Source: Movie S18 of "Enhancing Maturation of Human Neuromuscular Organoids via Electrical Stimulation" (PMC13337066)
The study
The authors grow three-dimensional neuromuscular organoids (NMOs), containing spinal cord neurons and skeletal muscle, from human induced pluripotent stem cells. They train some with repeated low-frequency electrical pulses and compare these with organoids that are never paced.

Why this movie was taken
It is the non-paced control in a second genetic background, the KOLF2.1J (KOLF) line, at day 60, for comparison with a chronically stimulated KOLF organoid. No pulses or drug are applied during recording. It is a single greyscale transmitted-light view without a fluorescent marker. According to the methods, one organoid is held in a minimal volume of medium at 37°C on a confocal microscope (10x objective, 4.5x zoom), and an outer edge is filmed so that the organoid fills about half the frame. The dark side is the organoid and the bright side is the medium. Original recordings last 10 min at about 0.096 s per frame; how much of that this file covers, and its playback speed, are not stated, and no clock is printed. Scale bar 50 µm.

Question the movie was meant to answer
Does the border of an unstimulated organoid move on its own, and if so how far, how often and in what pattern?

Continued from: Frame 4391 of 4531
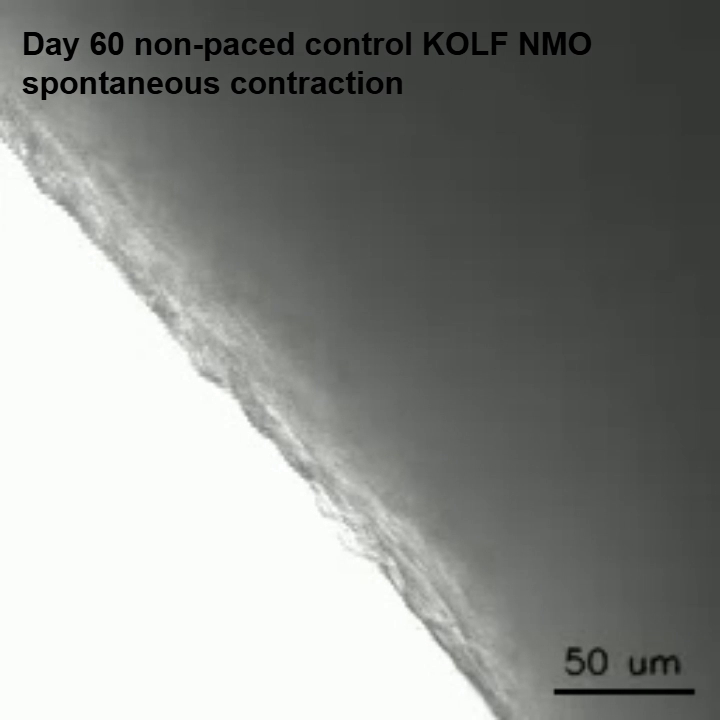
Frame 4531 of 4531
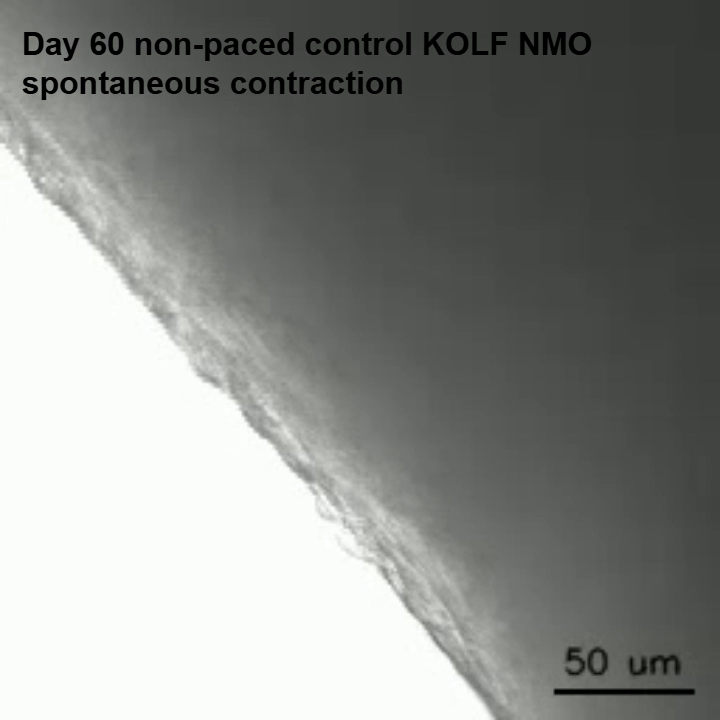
The organoid's muscle stays quiet to the end of the file, and the border barely moves. It gains less than 1 µm toward the medium, continuing the slow creep, while the notch, strands and loose loops hold their spacing. Followed about every 0.8 s if these are original frames, the border would have shown even a contraction as weak as the fourth. About 720 frames have passed since the fourth peak, so this silence neither supports nor breaks the rhythm.

Overall, this unstimulated organoid probably contracts on its own: four pulls in about 7 min at the original rate, a little under 2 min apart, shrinking from about 10 to 3 µm, each followed by essentially full release. The rim moving nearly as one piece, tilting only slightly, points to force from deeper fibres. Without a neural or receptor block, whether spinal neurons or myotubes set the pace stays open.

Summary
A day-60 neuromuscular organoid combines human spinal cord neurons and skeletal muscle. In such tissue, motor neuron acetylcholine or the myotubes' own excitability can trigger calcium release and shortening; the border shows the resulting pull. Times assume original frames at 0.096 s.

This organoid probably contracted spontaneously four times in about 7 min. The border was most displaced near frames 520 (50 s), 1721 (165 s), 2801 (269 s) and 3809 (366 s). Each time it moved quickly into the tissue side and along the margin, within about 1.5 s, then slid back: half the pull was undone in about 1–2 s and the rest over several seconds, as expected from shortening followed by calcium reuptake and elastic recoil. Amplitudes fell from about 10 to 5, 4 and 3 µm. The visible rim moved nearly as one piece, with a tilt of about one degree or less, so deeper fibres probably produced the force.

Between pulls the border crept outward, roughly 40 µm overall, slowing from about 1.8 to 0.6 µm per 100 frames, probably through rolling, settling or spreading. Other spontaneous recordings in this study, from paced and unpaced organoids, show a similar slowing drift, so it says little about muscle. No pull occurred after the fourth.

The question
Yes: the unstimulated border moves on its own. Four quick pulls of about 10, 5, 4 and 3 µm, each followed by return, come 1,200, 1,080 and 1,010 frames apart, a little under 2 min at the original rate. The pattern is rare and fairly regular, but it rests on only three intervals, and the real timescale depends on the unstated playback speed.

Followed about every 0.8 s, the border shows no other pull, so contractions of this kind were not missed; only much briefer or smaller twitches could have been. Creep shifts the baseline, and one edge of one organoid cannot give whole-organoid strength or identify the trigger.

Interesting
First, the contractions last seconds, whereas a single mature skeletal twitch typically lasts a fraction of a second. Bursts of motor neuron firing could summate the force, but immature muscle with slow calcium handling, or slow elastic recoil of the whole organoid, could do likewise. In other human organoids, curare and botulinum toxin inhibited spontaneous contractions (PMC8346474), which makes a nerve trigger plausible here. The duration is fairly certain if playback is original; the cause is a guess. Calcium imaging of neurons and muscle, with curare or tetrodotoxin, would separate these.

Second, the pulls weaken, mostly between the first and second, while intervals shorten slightly. Incomplete recovery or recruitment of fewer fibres could explain this, but the creep could also change how much motion reaches this edge. A day-60 unpaced organoid from the study's other recordings (Movie S12) gave three small pulls, about 1–1.5 µm, at a similar spacing of nearly 1,100 frames. That could reflect a common slow rhythm or coincidence. A shared disturbance of the rig is less likely, since other organoids were pulled at different intervals and in different directions, but this movie does not exclude it. Longer recordings of anchored organoids, with force measurement, would test these ideas.

Third, the rim keeps its spacing while being carried, and is drawn in further on the pale-patch side each time. This suggests that contractile fibres lie deeper, with an uneven pull or slight turning of the organoid, and that the surface strands are passive. I am moderately sure, because a rigid shift could look similar. Staining for myosin and acetylcholine receptors after live imaging would locate the muscle.

